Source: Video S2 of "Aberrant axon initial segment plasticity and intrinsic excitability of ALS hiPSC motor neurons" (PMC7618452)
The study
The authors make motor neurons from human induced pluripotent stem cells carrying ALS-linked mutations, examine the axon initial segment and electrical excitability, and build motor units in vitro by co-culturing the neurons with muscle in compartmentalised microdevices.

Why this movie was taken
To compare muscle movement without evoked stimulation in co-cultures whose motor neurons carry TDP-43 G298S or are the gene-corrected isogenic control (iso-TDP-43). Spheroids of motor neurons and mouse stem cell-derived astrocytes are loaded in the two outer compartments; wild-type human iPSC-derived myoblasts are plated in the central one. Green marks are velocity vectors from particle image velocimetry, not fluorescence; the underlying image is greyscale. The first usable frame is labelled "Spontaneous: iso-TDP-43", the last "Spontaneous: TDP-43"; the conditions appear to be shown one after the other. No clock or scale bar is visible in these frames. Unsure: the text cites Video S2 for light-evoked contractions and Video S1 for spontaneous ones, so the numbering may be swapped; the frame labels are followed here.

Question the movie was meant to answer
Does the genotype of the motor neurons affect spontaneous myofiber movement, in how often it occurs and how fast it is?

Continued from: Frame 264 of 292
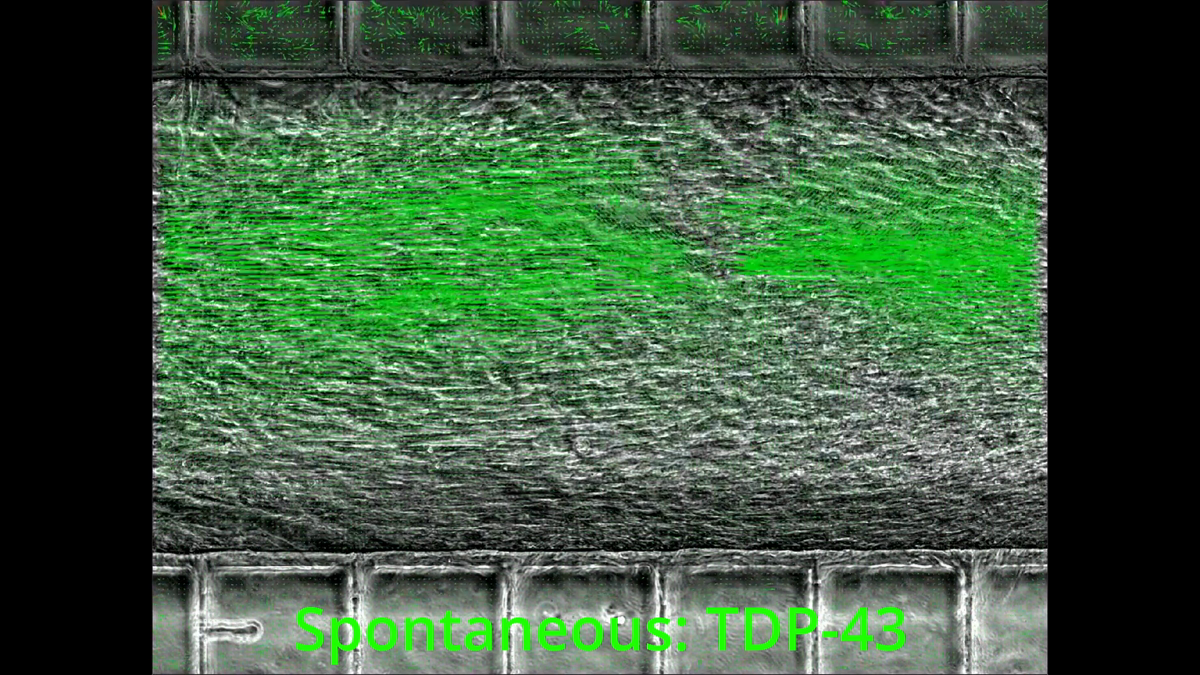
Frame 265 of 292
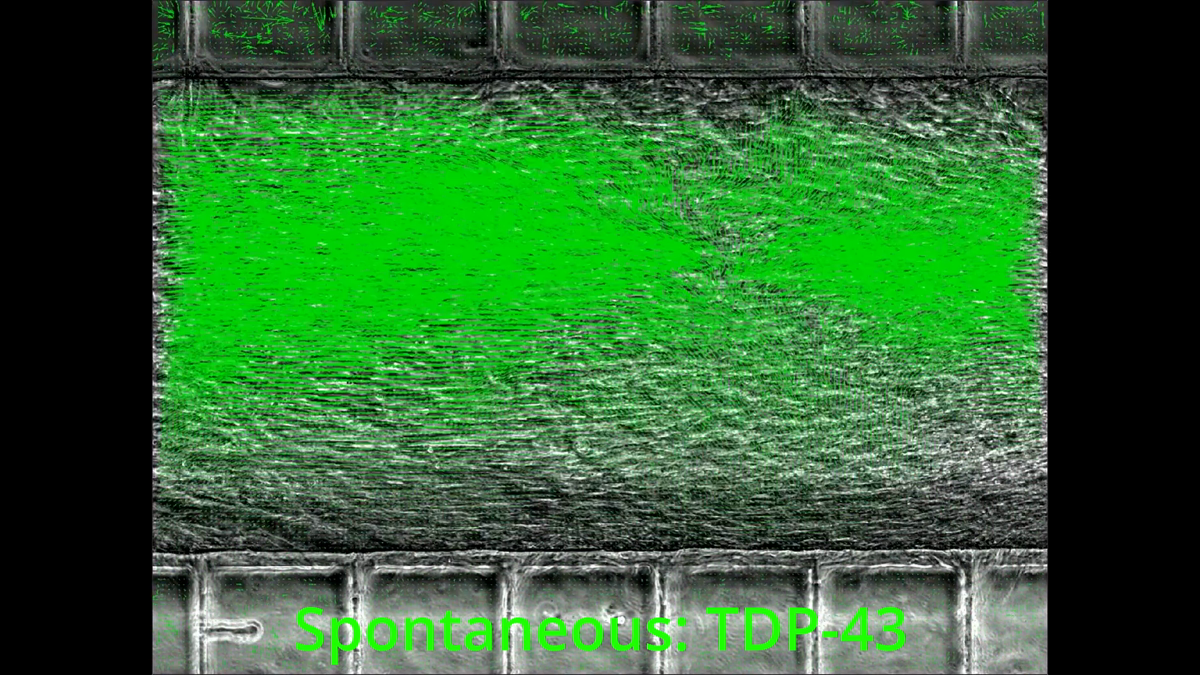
The muscle with mutant motor neurons is still speeding up, in one large coordinated contraction. Within a single frame, vectors along the fibers become much denser on both sides of the quiet point right of centre. Movement now fills most of the left half, strengthens toward the right end and spreads weakly into the lower-middle fibers, while those along the lower wall barely move.

The two sides are still closing on the quiet point, so the fibers are shortening. Above it, vectors lie across the fiber axis because fibers near the upper wall are drawn toward the middle of the sheet. That is the opposite of bulging outward. It would fit bowed fibers of the upper arc straightening as they tense, or being pulled in by contracting neighbours.

Such a rapid, broad rise suggests many fibers activated nearly together, perhaps by synchronised motor neuron firing in the spheroids. Pull through the connected sheet probably enlarges the moving area, and muscle-generated excitation is not excluded.

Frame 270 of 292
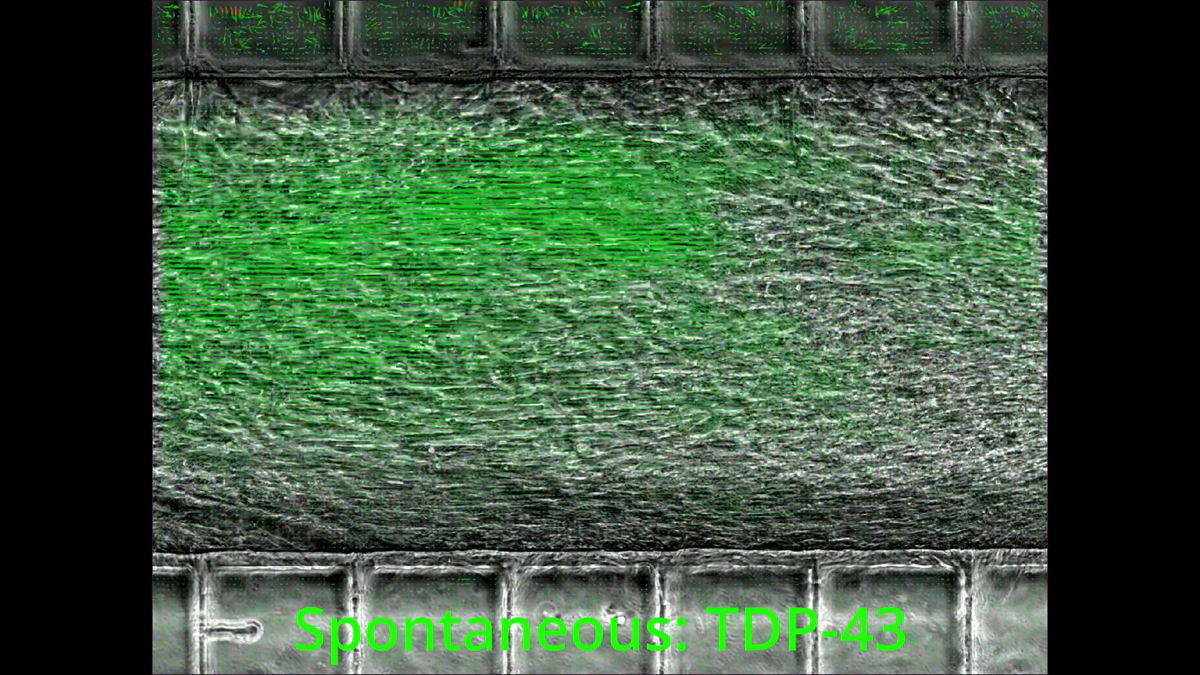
The muscle with mutant motor neurons reaches its fastest movement and then abruptly slows. Vectors stay dense through about frame 268, extending lower on the left side and reaching weakly into the fibers by the lower wall, then thin at frame 269 and drop sharply by frame 270. Fibers right of the quiet point slow first, while those to its left keep moving weakly.

Because the vectors report speed rather than length, this slowing probably marks shortening nearing its limit, as active force comes into balance with the stretched, anchored sheet. The fibers need not have relaxed yet; a return movement would show that calcium has been cleared and cross-bridges have released. The uneven slowing suggests the two sides differ in activation or mechanical load.

The near-simultaneous movement on both sides still fits synchronised motor neuron input, with the lower fibers probably dragged passively, but excitation arising in the muscle remains possible.

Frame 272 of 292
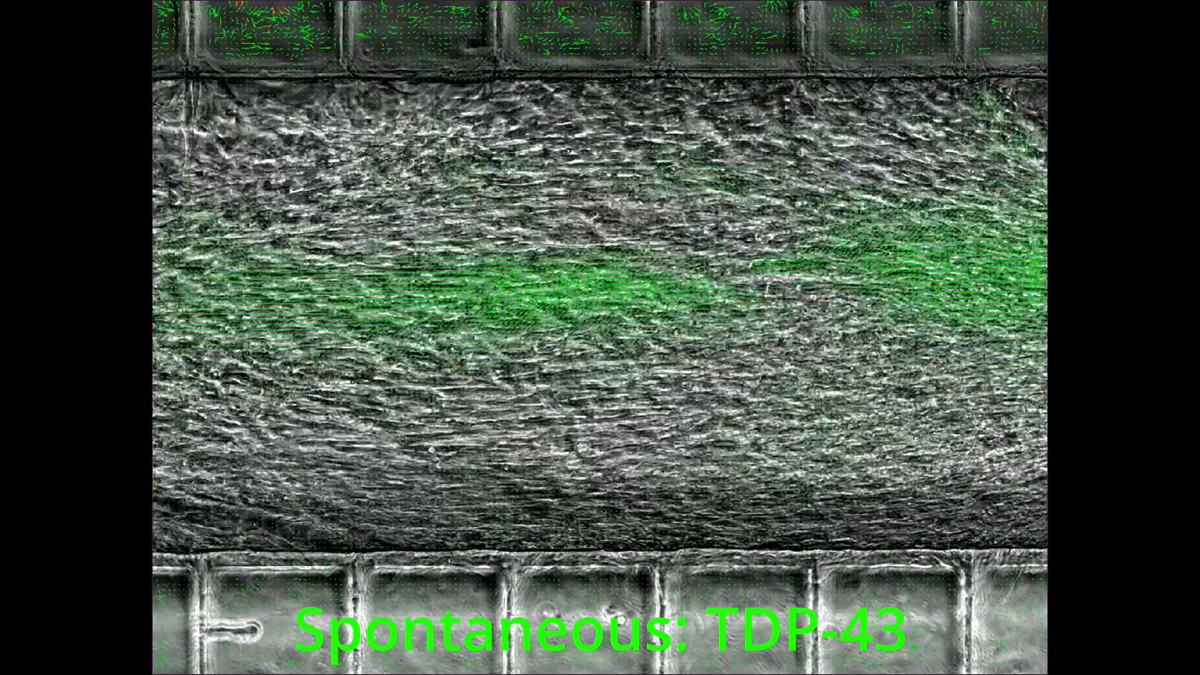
The muscle with mutant motor neurons reaches its greatest shortening, pauses and begins to relax in some of its fibers. At frame 271 only weak vectors remain, mainly along the upper left fibers. Both sides are now displaced toward the quiet point, the upper left fibers furthest, which amounts to roughly 3% shortening of the most active part of the sheet. Active force is then briefly balanced by the stretched anchors and neighbours.

By frame 272 fibers in the central band left of the quiet point and others toward the right end move again, now back outward, while the upper left fibers hold their shortened position. Relaxation thus starts in the central band and the right end. There, calcium is presumably being pumped back into the sarcoplasmic reticulum and cross-bridges are releasing, so the anchored sheet can pull the fibers back. The upper left fibers may have been activated later, may be clearing calcium more slowly, or may carry a different load; the movie cannot say which.

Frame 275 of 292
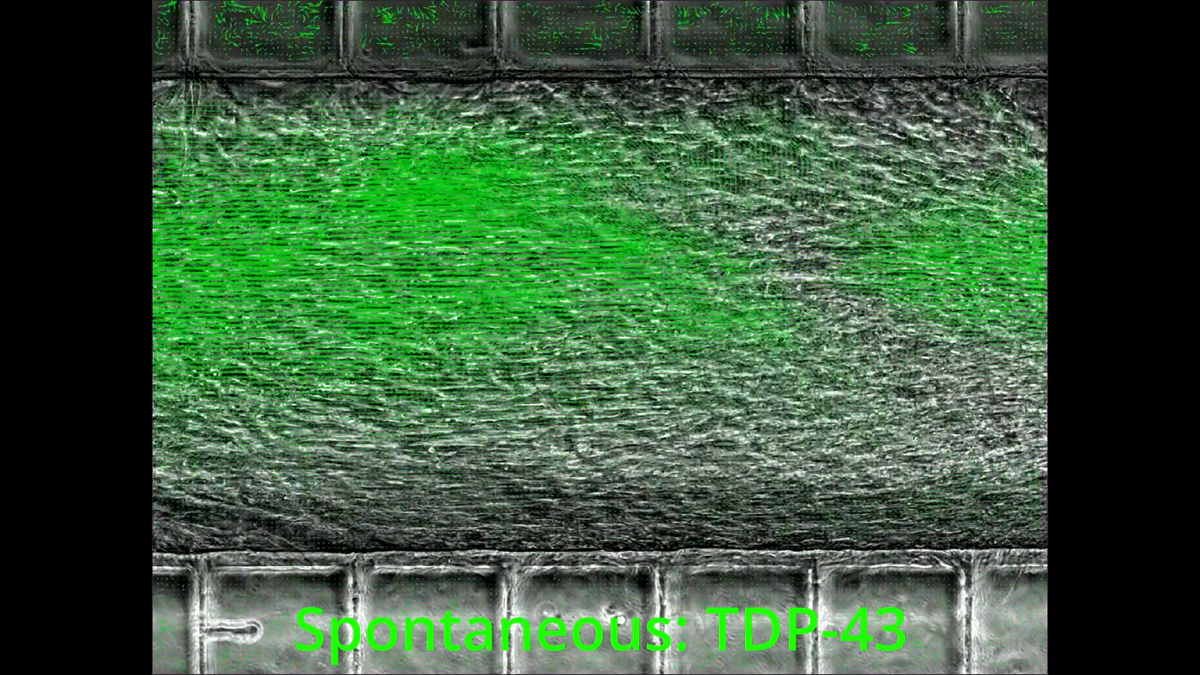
The muscle with mutant motor neurons keeps relaxing, and the return stroke accelerates. Outward movement of the central band first spreads at moderate speed through the left half by frame 273. By frame 275 it surges, now also along the upper left fibers that were still holding their shortened position at frame 273. Fibers at the right end move back less strongly, and those by the lower wall barely move.

A passive elastic recoil alone would usually slow as tension falls, so the acceleration suggests that active force is collapsing in more and more fibers. The order is central band first, then the upper left arc. That fits the upper left fibers staying active longer and then giving way, so that the tension stored in the stretched anchors and neighbours pulls the sheet outward. A new motor neuron volley is not needed to explain this speed, since the fibers lengthen.

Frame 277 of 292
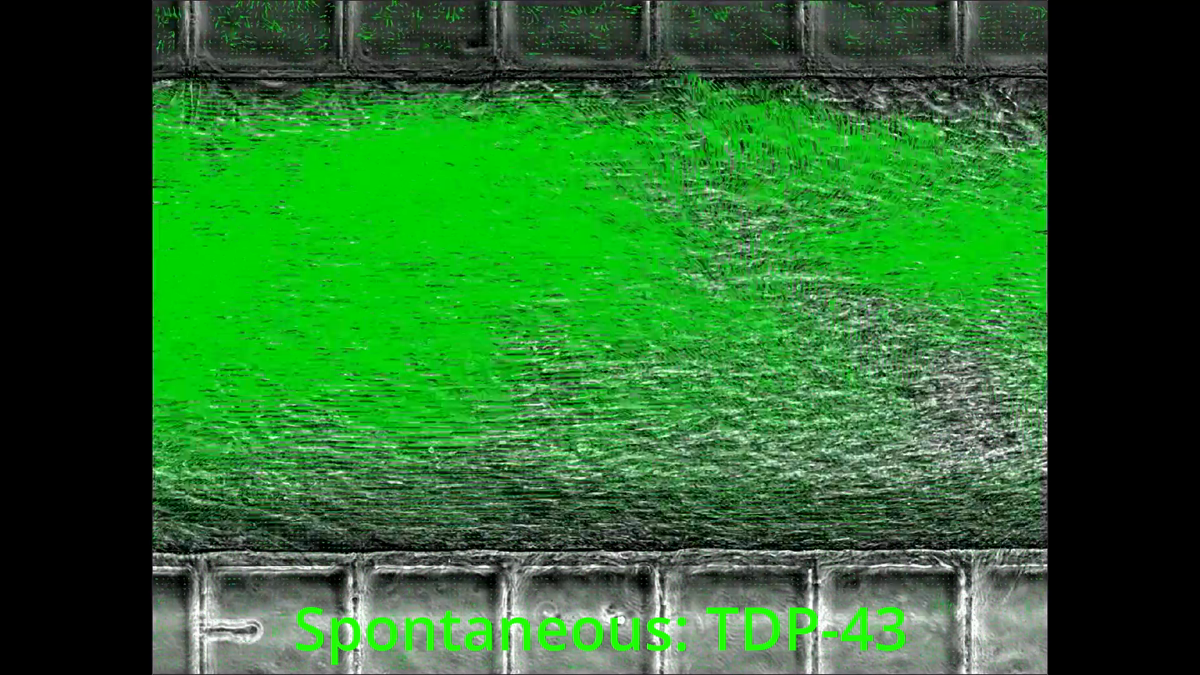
The muscle with mutant motor neurons reaches the fastest part of its relaxation, with most of the sheet moving back outward. The upper left arc and the left end quicken first at frame 276. By frame 277 dense vectors fill nearly the whole left half and strengthen at the right end. Fibers by the upper wall right of centre move across their own axis, as expected if they are released back toward the wall, while those by the lower wall are only weakly dragged.

A slow start followed by a sudden, fast return is known in skeletal fibers and myofibrils: force falls slowly while sarcomeres keep their length, then rapidly once a few weaker sarcomeres give way and lengthen (PMC7932984). Something similar, spread over many connected fibers, is probably happening here, with each group that lets go shifting load onto its neighbours. The two large movements are therefore one contraction and its relaxation and should be counted once.

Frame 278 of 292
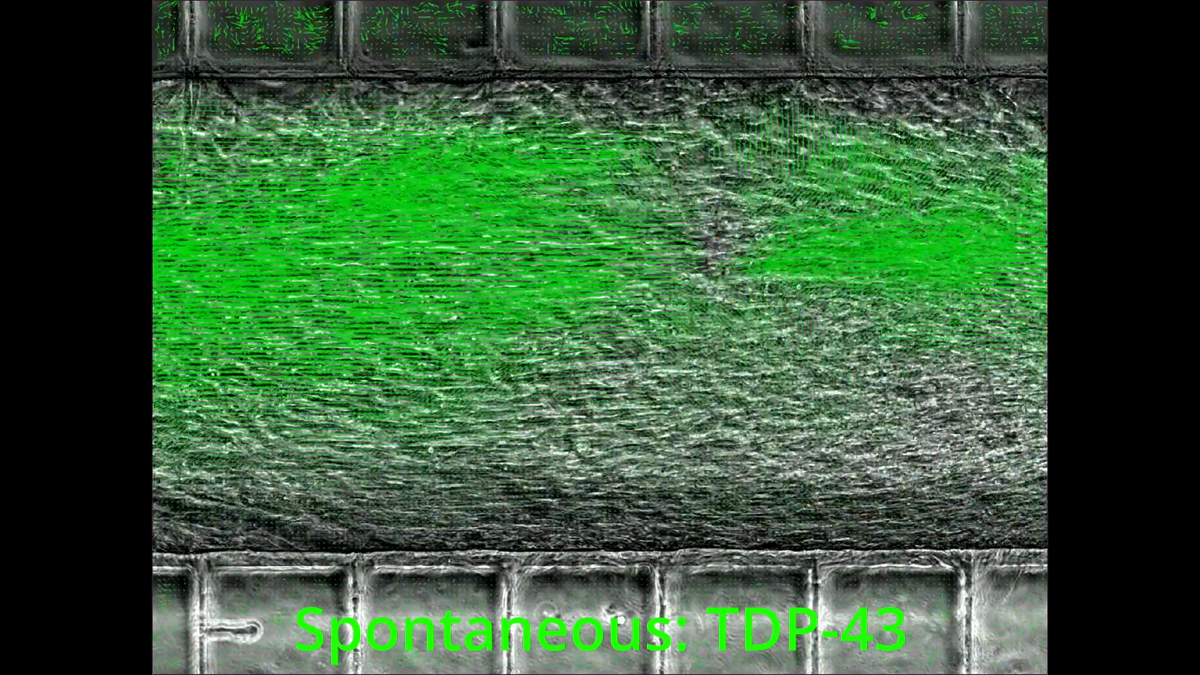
The muscle with mutant motor neurons passes the peak speed of its return stroke and begins to slow, though it is still moving widely. Within one frame, vectors thin on both sides of the quiet point. They stay densest along the upper left arc, at the left end and in a band running to the right end, while the crosswise movement by the upper wall weakens and the lower-wall fibers are nearly still.

The fibers are still moving outward, so the slowing means that the stretched anchors and neighbours are losing the tension that pulled them back. Both sides slow within the same frame, unlike the contraction, when the right side slowed first. That fits a sheet recoiling under a shared mechanical load, whereas shortening depended on which fibers were active and when. Remaining attached cross-bridges and the viscosity of the tissue probably damp the movement as well.

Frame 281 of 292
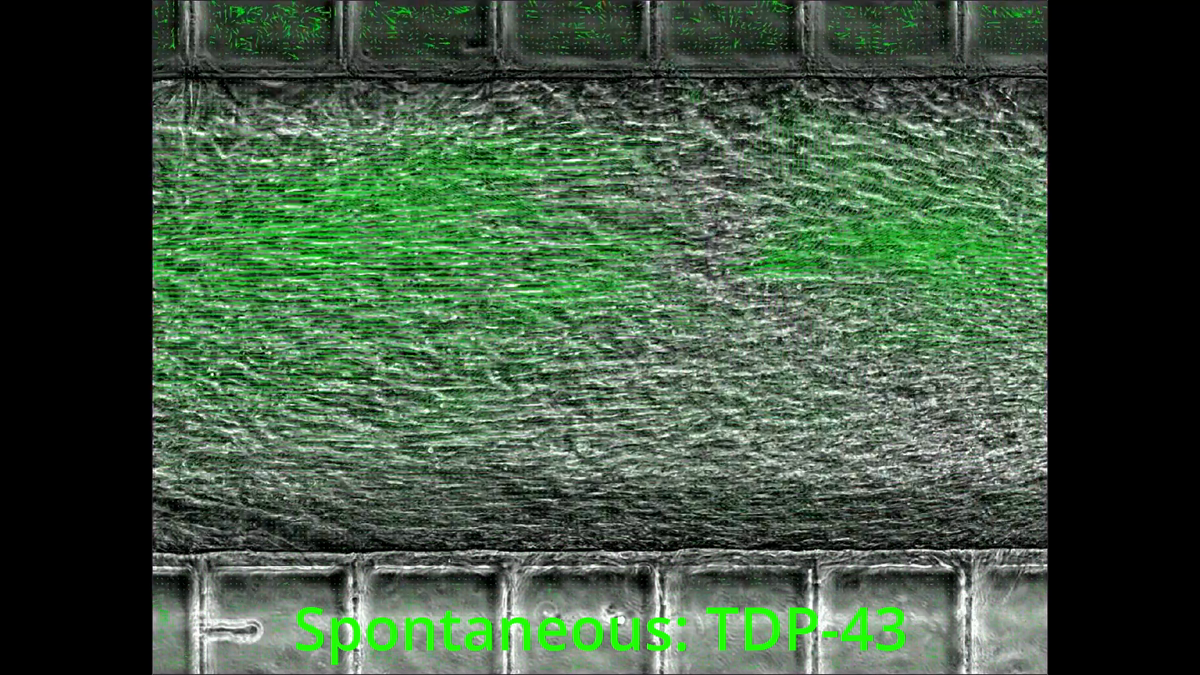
The muscle with mutant motor neurons is winding down its return stroke. Vectors thin across the left half at frame 279 and weaken on both sides of the quiet point by frame 281, with the band right of it staying relatively fast until then. By frame 281 the upper left fibers have recovered roughly three quarters of their shortening and the right-end fibers somewhat less.

A decelerating return is what relaxation should produce, as calcium is pumped back into the sarcoplasmic reticulum, remaining cross-bridges release and the stretched sheet recoils with less and less tension. The contraction, by contrast, dropped almost to a stop within a few frames of its dense phase, as active force met the resistance of the anchored tissue. The lag on the right probably reflects different local load or relaxation timing. Fibers along the lower wall are already back in place, as expected if they were only dragged.

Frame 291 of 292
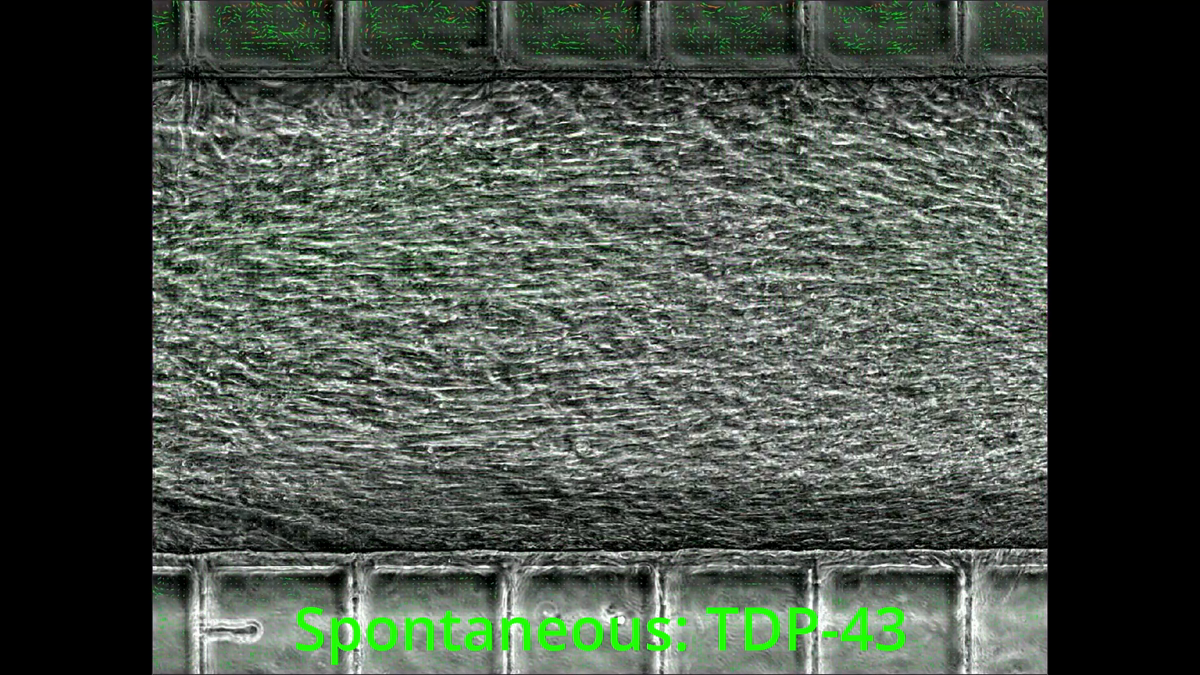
The muscle with mutant motor neurons settles almost to rest, with no further broad movement before the movie's end. Speed falls steeply between frames 281 and 283 on both sides of the quiet point, then decays slowly. By frame 291 only faint vectors remain, mainly in the left half, and the most active fibers have recovered some 80 to 90% of their shortening. This slow tail fits the last cross-bridges releasing while the viscoelastic sheet creeps back toward its resting length, which it has not quite reached.

Overall, muscle paired with TDP-43 G298S neurons made about five contractions, counting the last one with its return once, against three in the control over a similar number of frames. Its early twitches were faster but moved fibers no further than the control's first contraction; only the last was far larger. That fits greater spontaneous motor neuron drive, but one recording per genotype cannot exclude differences in innervation, muscle maturity or self-generated contraction.

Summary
Wild-type human myofibers form an anchored, aligned sheet that can be excited by motor neurons whose axons should enter through the microchannels. Acetylcholine release would depolarise the fibers, calcium would drive shortening, and calcium re-uptake with elastic recoil would restore length. Axons, junctions, spikes and calcium are not visible here; only fiber movement is.

With iso-TDP-43 neurons (frames 1–146), oblique fibers finished a local contraction already under way at frame 1 and relaxed by about frame 17. One small group near the right end twitched at frames 58–59 and again at 101–102. The muscle otherwise rested.

With TDP-43 G298S neurons (from frame 147), fibers near the lower wall twitched at frame 182 and again at 201, with an upper right group joining at 207. After a rest, central fibers contracted at 246 and an upper arc at 254. From frame 261 both moved together and most of the sheet shortened until 271, then lengthened from 272, fastest near 277, and had almost settled by 291. Fibers moved inward before the pause and back outward after it, so this was one contraction and its relaxation. Real time is unknown.

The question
Partly. Muscle paired with TDP-43 G298S neurons moved more often, faster and over more of the sheet: about five contractions (six if the upper right group at 207 is counted separately) against three in the control over the same number of frames. The distance moved differs less evenly. Fibers in the early mutant twitches moved no further than in the control's first contraction, whereas the last contraction moved them roughly twenty times as far. The size difference therefore rests on a single event. Greater spontaneous neuronal drive fits, and other iPSC motor neurons with TARDBP mutations were hyperexcitable early in culture (PMC4338554). One recording per genotype, with no blocker or neuronal readout, still cannot exclude muscle-generated activity or differences in innervation or maturity.

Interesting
1. Central fibers (246) and the upper arc (254) first contract separately, then move together at 261 just before the near-global surge. Motor neurons may synchronise progressively, or excitation may arise and sum in the muscle. Fairly sure of the order, unsure of the cause. Test: calcium imaging of spheroids and muscle together, with an acetylcholine receptor blocker.

2. Relaxation is uneven: the central band and right end lengthen from frame 272 while the upper left fibers stay short until after 273, and the quiet point moves right and then back. Late activation, slower calcium clearance or different load could explain it. Fairly sure of the order, unsure of the cause. Test: map calcium and signed displacement in the same fibers.

3. Fibers near the lower wall twitched first (frames 182, 201), yet those along the wall moved only about a twentieth as far as the upper fibers during the large contraction. They may belong to other motor units or be stiffly anchored. Fairly sure of the stillness. Test: stimulate each spheroid separately, map junctions and measure local stiffness.

